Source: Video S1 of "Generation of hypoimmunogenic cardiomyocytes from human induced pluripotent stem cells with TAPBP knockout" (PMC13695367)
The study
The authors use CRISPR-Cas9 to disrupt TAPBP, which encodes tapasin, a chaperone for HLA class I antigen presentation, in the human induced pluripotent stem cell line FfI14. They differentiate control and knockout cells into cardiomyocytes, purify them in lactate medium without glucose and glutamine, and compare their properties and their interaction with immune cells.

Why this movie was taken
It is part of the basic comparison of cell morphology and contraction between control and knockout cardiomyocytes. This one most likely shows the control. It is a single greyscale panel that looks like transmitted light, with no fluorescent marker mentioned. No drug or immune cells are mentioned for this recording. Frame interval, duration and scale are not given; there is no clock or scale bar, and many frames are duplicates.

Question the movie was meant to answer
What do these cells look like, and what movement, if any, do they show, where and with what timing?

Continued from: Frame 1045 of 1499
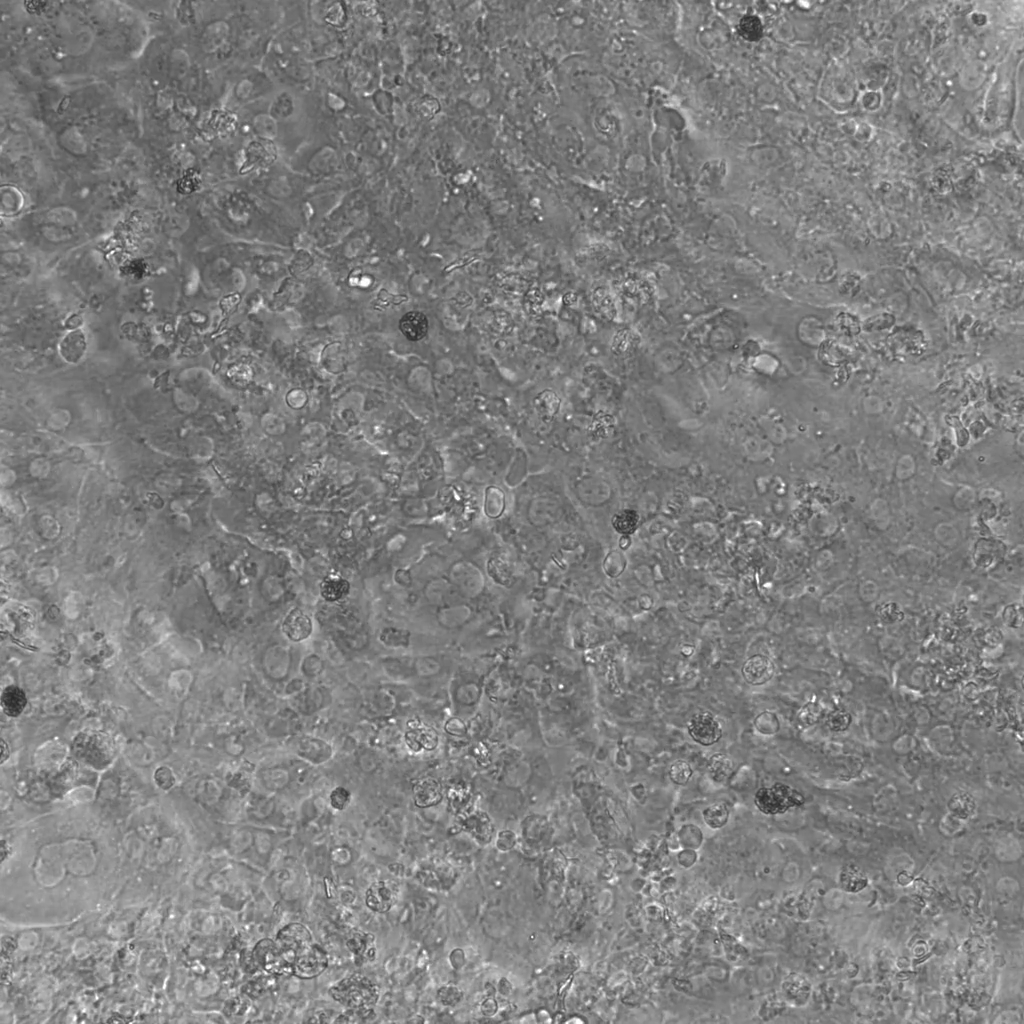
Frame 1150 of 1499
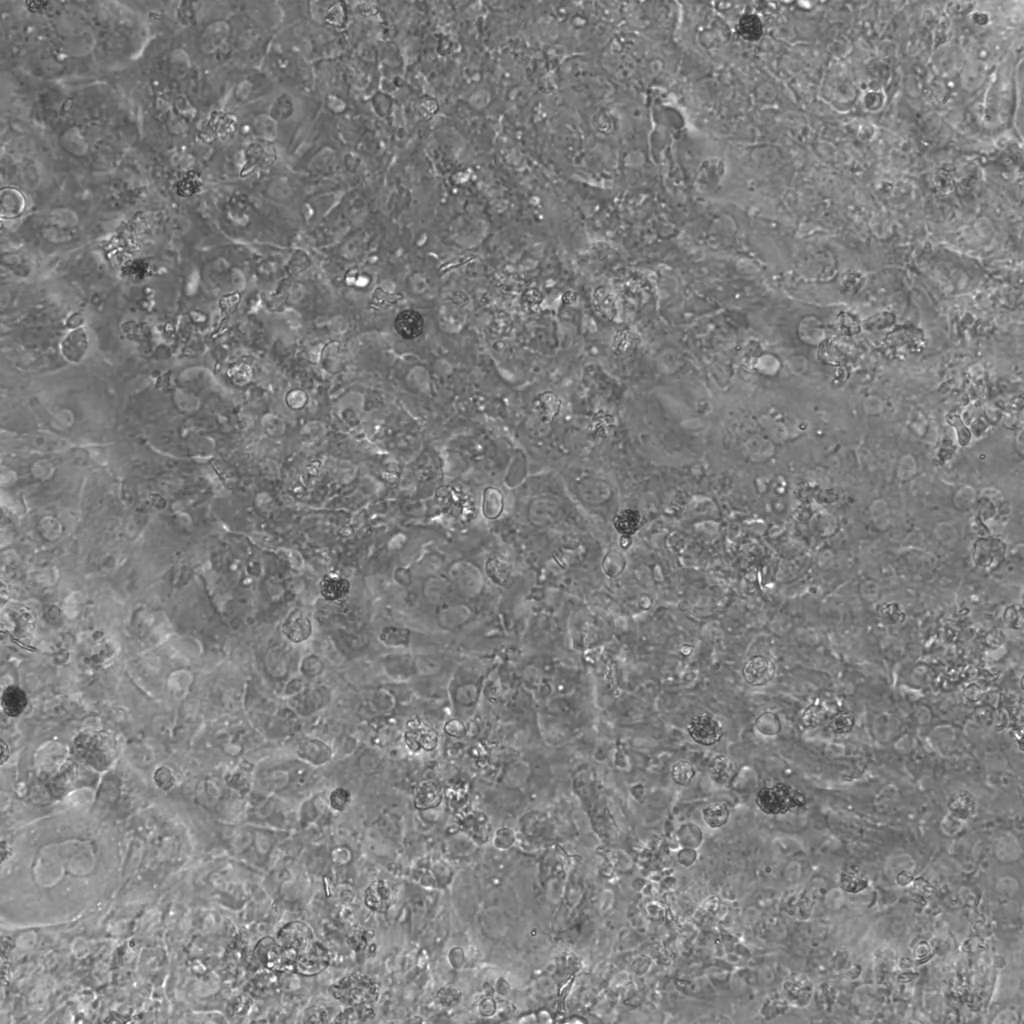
The sheet remains contracted while its middle is pulled to the other side. The central dark sphere travels about a sixth of its own width away from the budded sphere and dark clump, passing its resting place early and then slowing. The dark sphere on the opposite side moves inward to meet it, so cells between those two are shortening and stretching the middle. The clump is still slightly inward of rest at the end but has begun to let go. The large spread cell's border is tugged while its nucleus hardly moves.

The swing is larger than the first inward stroke because the sphere crosses rest and goes beyond it; this does not mean that the resting position was partly shortened. Most of the field is still displaced, which fits a sustained calcium plateau with tension passing between groups of cells. The rounder look of the refractile body may be a slight change in height as the tissue is pulled.

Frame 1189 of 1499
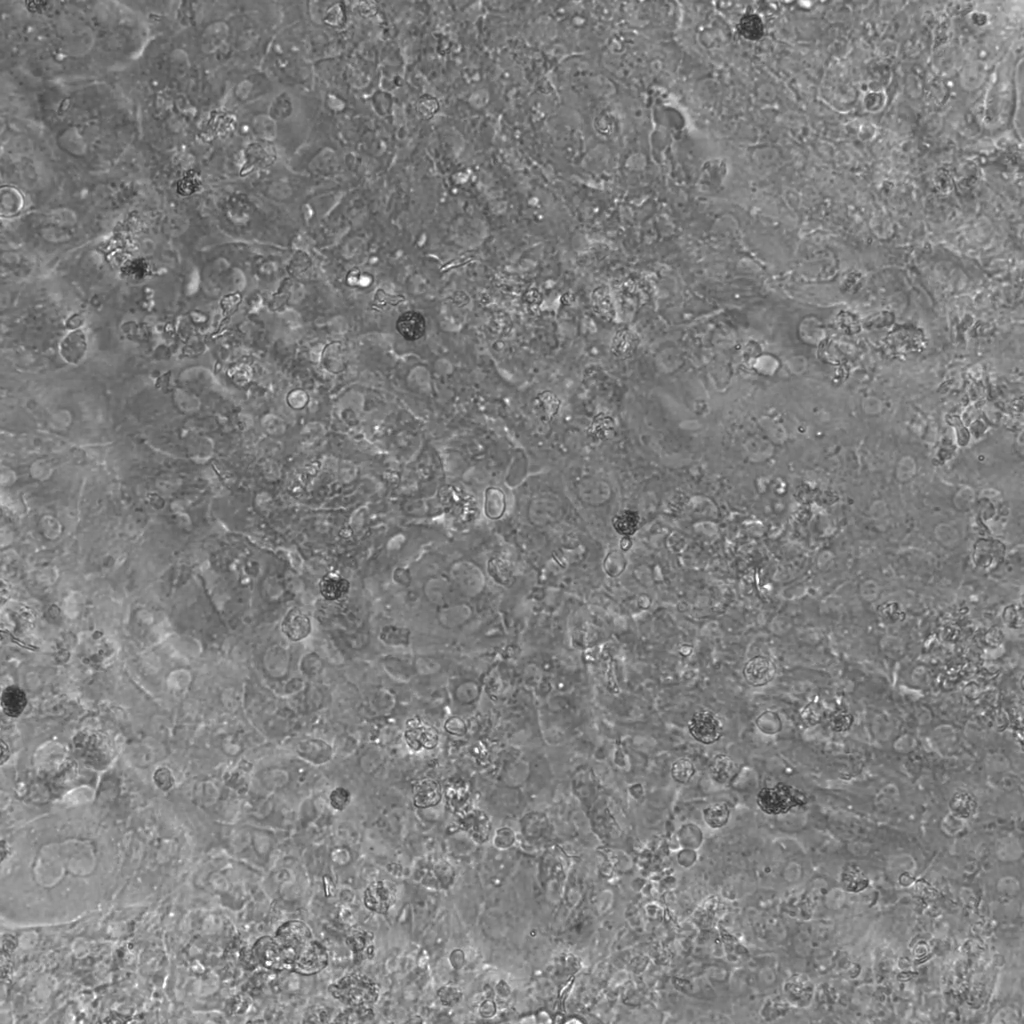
The sheet relaxes and ends its fourth beat. The dark clump first swings outward beyond rest while the central dark sphere is at its farthest, and then the field springs back. The central sphere, bright refractile pair and upright oval cell move toward the budded sphere's side because they are returning to their resting places, and the budded sphere returns to meet them. The border of the large spread cell, tugged during the contraction, is released as well.

Half of the displacement is gone about 30 frames into the interval, and roughly a third remains at the end. The fast phase fits most cells clearing calcium and releasing myosin at nearly the same time, while the clump's overshoot again suggests that its cells let go first and were stretched. The incomplete return is relaxation caught before its slow tail, not a weaker beat.

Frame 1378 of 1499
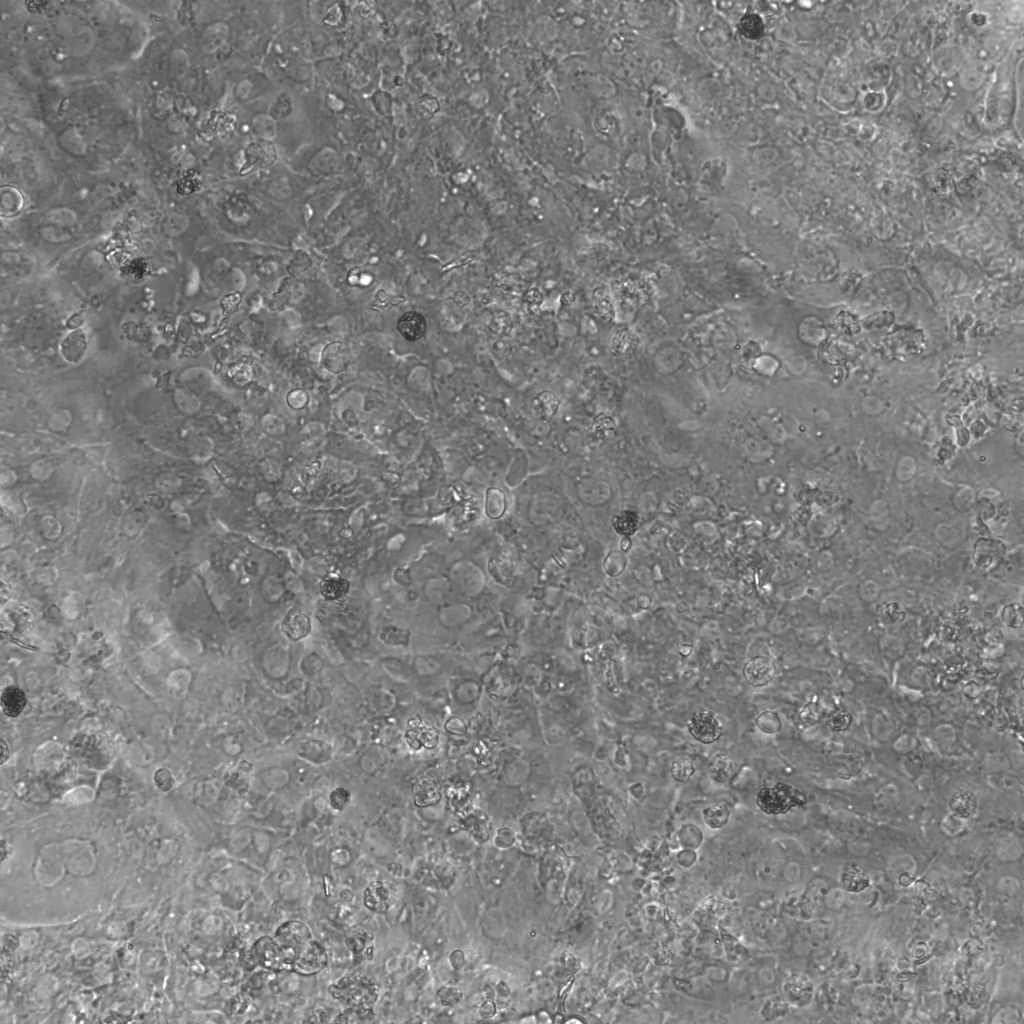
The sheet settles from the last beat and then rests through the remainder of this long interval. The central dark sphere, bright refractile pair, upright oval cell and budded sphere complete a slow return early on, then stay in place until the last frame, and no beat falls within the stretch. Slightly sharper outlines on some round bodies are too small to show a change in the cells.

This is diastole, probably with calcium low and few myosin heads bound to actin. In each full cycle so far the sheet has spent about two fifths of the time contracted and the rest relaxing slowly or still, a long pause for a spontaneously beating culture to fill. From other work, slow depolarisation of pacemaker-like cells would lead toward the next action potential during such a pause; nothing in this unlabelled movie reports it.

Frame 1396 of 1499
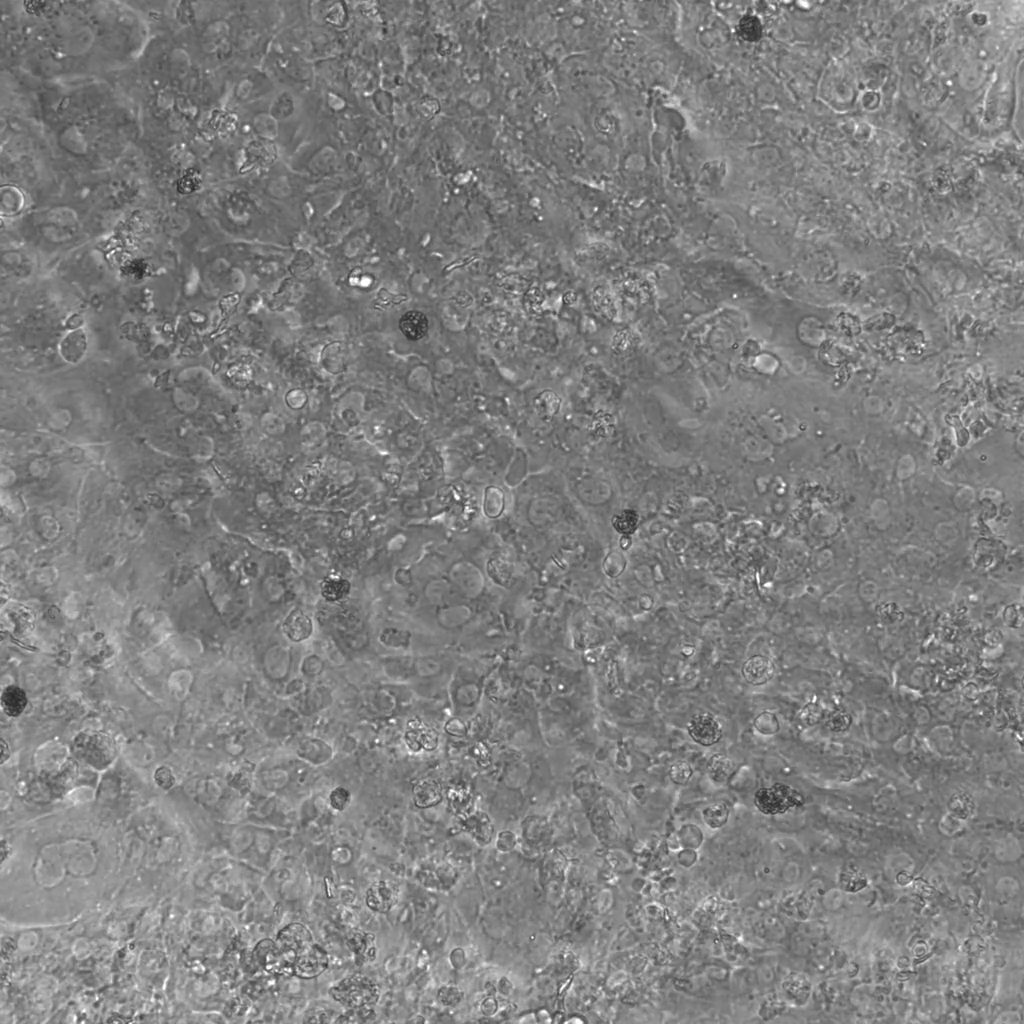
The sheet contracts in its fifth beat after the long rest. Half of the displacement is reached within about six frames of the start and nearly all within 16. The central dark sphere shifts toward the dark clump's side, the clump and the upper-edge sphere move toward the middle, and the upright oval cell edges toward the central sphere. The large spread cell's nucleus shifts only slightly, so connected cells rather than the stage are moving.

The onset follows the previous one by about 345 frames, as before, and the pattern of pulls is nearly identical to earlier beats. A change in tone would not recur so exactly; the cells are probably being re-excited by a steady pacemaker, with junctions carrying excitation and calcium triggering the pull in each group. Relaxation is not yet visible in this beat.

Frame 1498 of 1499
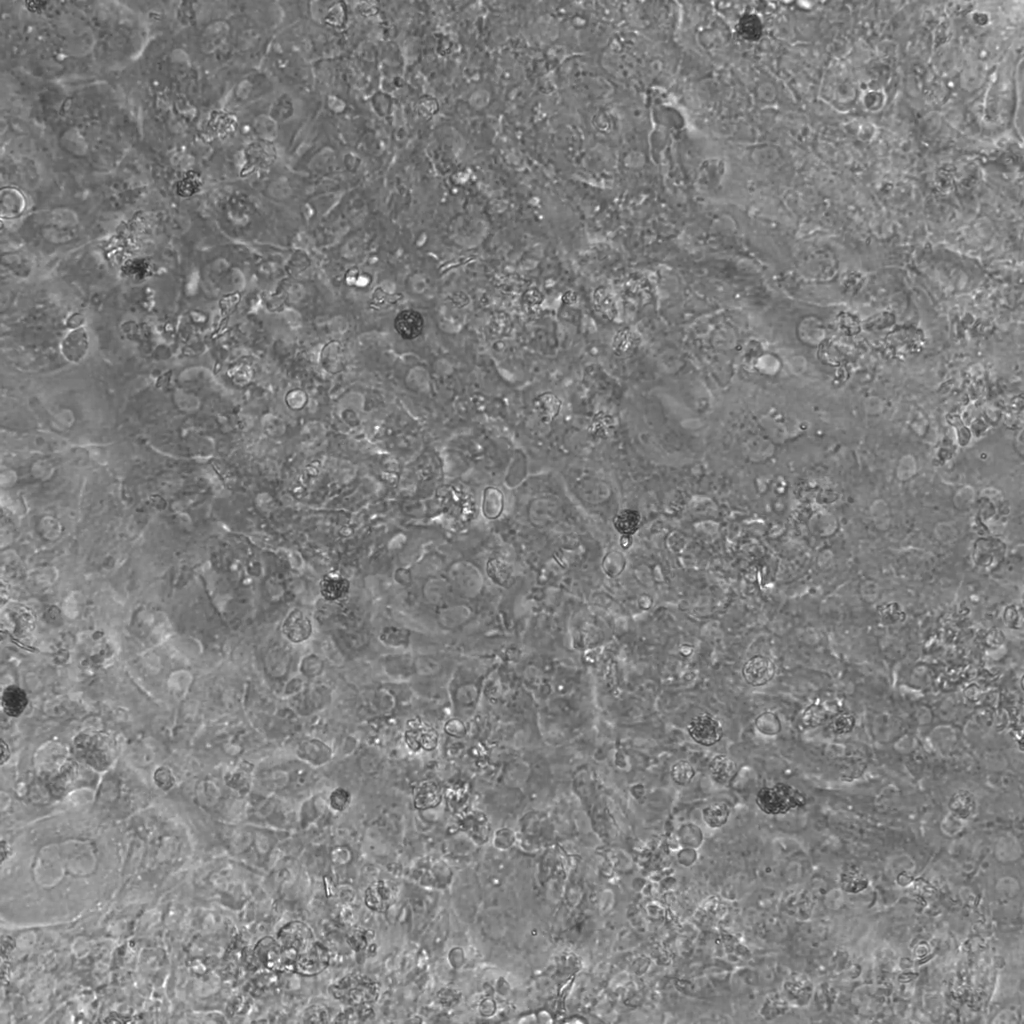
The sheet ends the recording still contracted, late in the plateau of its fifth beat. The central dark sphere swings about a sixth of its width away from the dark clump, past its resting place, with the bright refractile pair following, while the dark sphere on the opposite side moves to meet it. The clump has slid most of the way back toward rest, as it does first in each beat, but the fast recoil of the whole field has not yet come.

Most of the field is still displaced, so myosin is probably still pulling in many cells while a few have begun to let go. That the sphere passes beyond its earlier resting position reflects pull from neighbours on the far side, not a changed resting tone.

Overall, the movie shows an intact sheet beating regularly, with almost simultaneous starts, small patchy strokes, a long held contraction and long rests. The beat rate in real time is unknown, and nothing here reveals tapasin's effect without the knockout comparison.

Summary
The sheet of iPSC-derived cardiomyocytes beats regularly. Five contractions begin near frames 1, 344, 688, 1033 and 1379. In each, displacement rises from a tenth to nine tenths of its peak in about 14 frames, is held for over 100 frames, and falls mainly within about 25 frames before a slow tail. The cells then rest until the next beat. Calcium rises probably drive the pull of myosin on actin, and junctions probably spread the excitation, but no calcium signal or sarcomere is visible.

Shortening is patchy. Groups of cells draw together and stretch the tissue between them. The central dark sphere is first pulled one way, then past its resting place the other way as the opposite flank shortens. The dark clump lets go first and briefly swings outward before the whole field recoils. Resting positions return after every complete beat. The last frame is still in the contracted plateau. The sheet stays intact.

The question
Mostly answered. The cells form a crowded, nearly continuous sheet with pale nuclei and overlying granular spheres (frame 1). Almost the whole field moves in every beat, by up to about a tenth of the central sphere's width. Starts are 344 to 345 frames apart. Each contraction lasts about 142 frames between its half-way points, some 41 percent of the cycle. Most of the field starts within about six frames, in nearly the same order each time, so beating is synchronous at this resolution; release is more staggered. The real frame interval is unknown. If the file kept the 150 frames per second used elsewhere with a cell-motion system (PMC7511828), the rate would be about 26 beats per minute, but nothing confirms this. The study's other movie also beats regularly, about every 310 frames; one field of each cannot show an effect of tapasin.

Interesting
1. The early map of shortening and stretching repeats almost exactly from beat to beat, but a different map appears late in the plateau. Some groups probably shorten later or hold force longer, stretching weaker neighbours. In another such sheet contraction began at several sites, and its authors suggested a passively stretched centre (PMC7511828). I am confident of the pattern and less so of the cause. Displacement mapping with calcium imaging, then troponin T and connexin 43 staining, would test it.

2. The large spread cell, with two nuclei or one lobed nucleus, is moved least. Its nucleus shifts slightly in every beat and its border is tugged further, so it may be passive and firmly attached: a quiescent cardiomyocyte or a surviving non-muscle cell. I am confident of the movement but not of its identity. Calcium imaging followed by troponin T, vimentin and DNA staining would separate these options.

3. The clump region releases before the field and overshoots outward in each complete beat. Isolated myofibrils also relax slowly at first, then fast once a few weak sarcomeres give (PMC7932984), and early release of some cells may start recoil here similarly. I have moderate confidence in the order and low confidence in the cause. Fast calcium imaging could show whether calcium falls earlier there, or whether those cells are simply weaker.

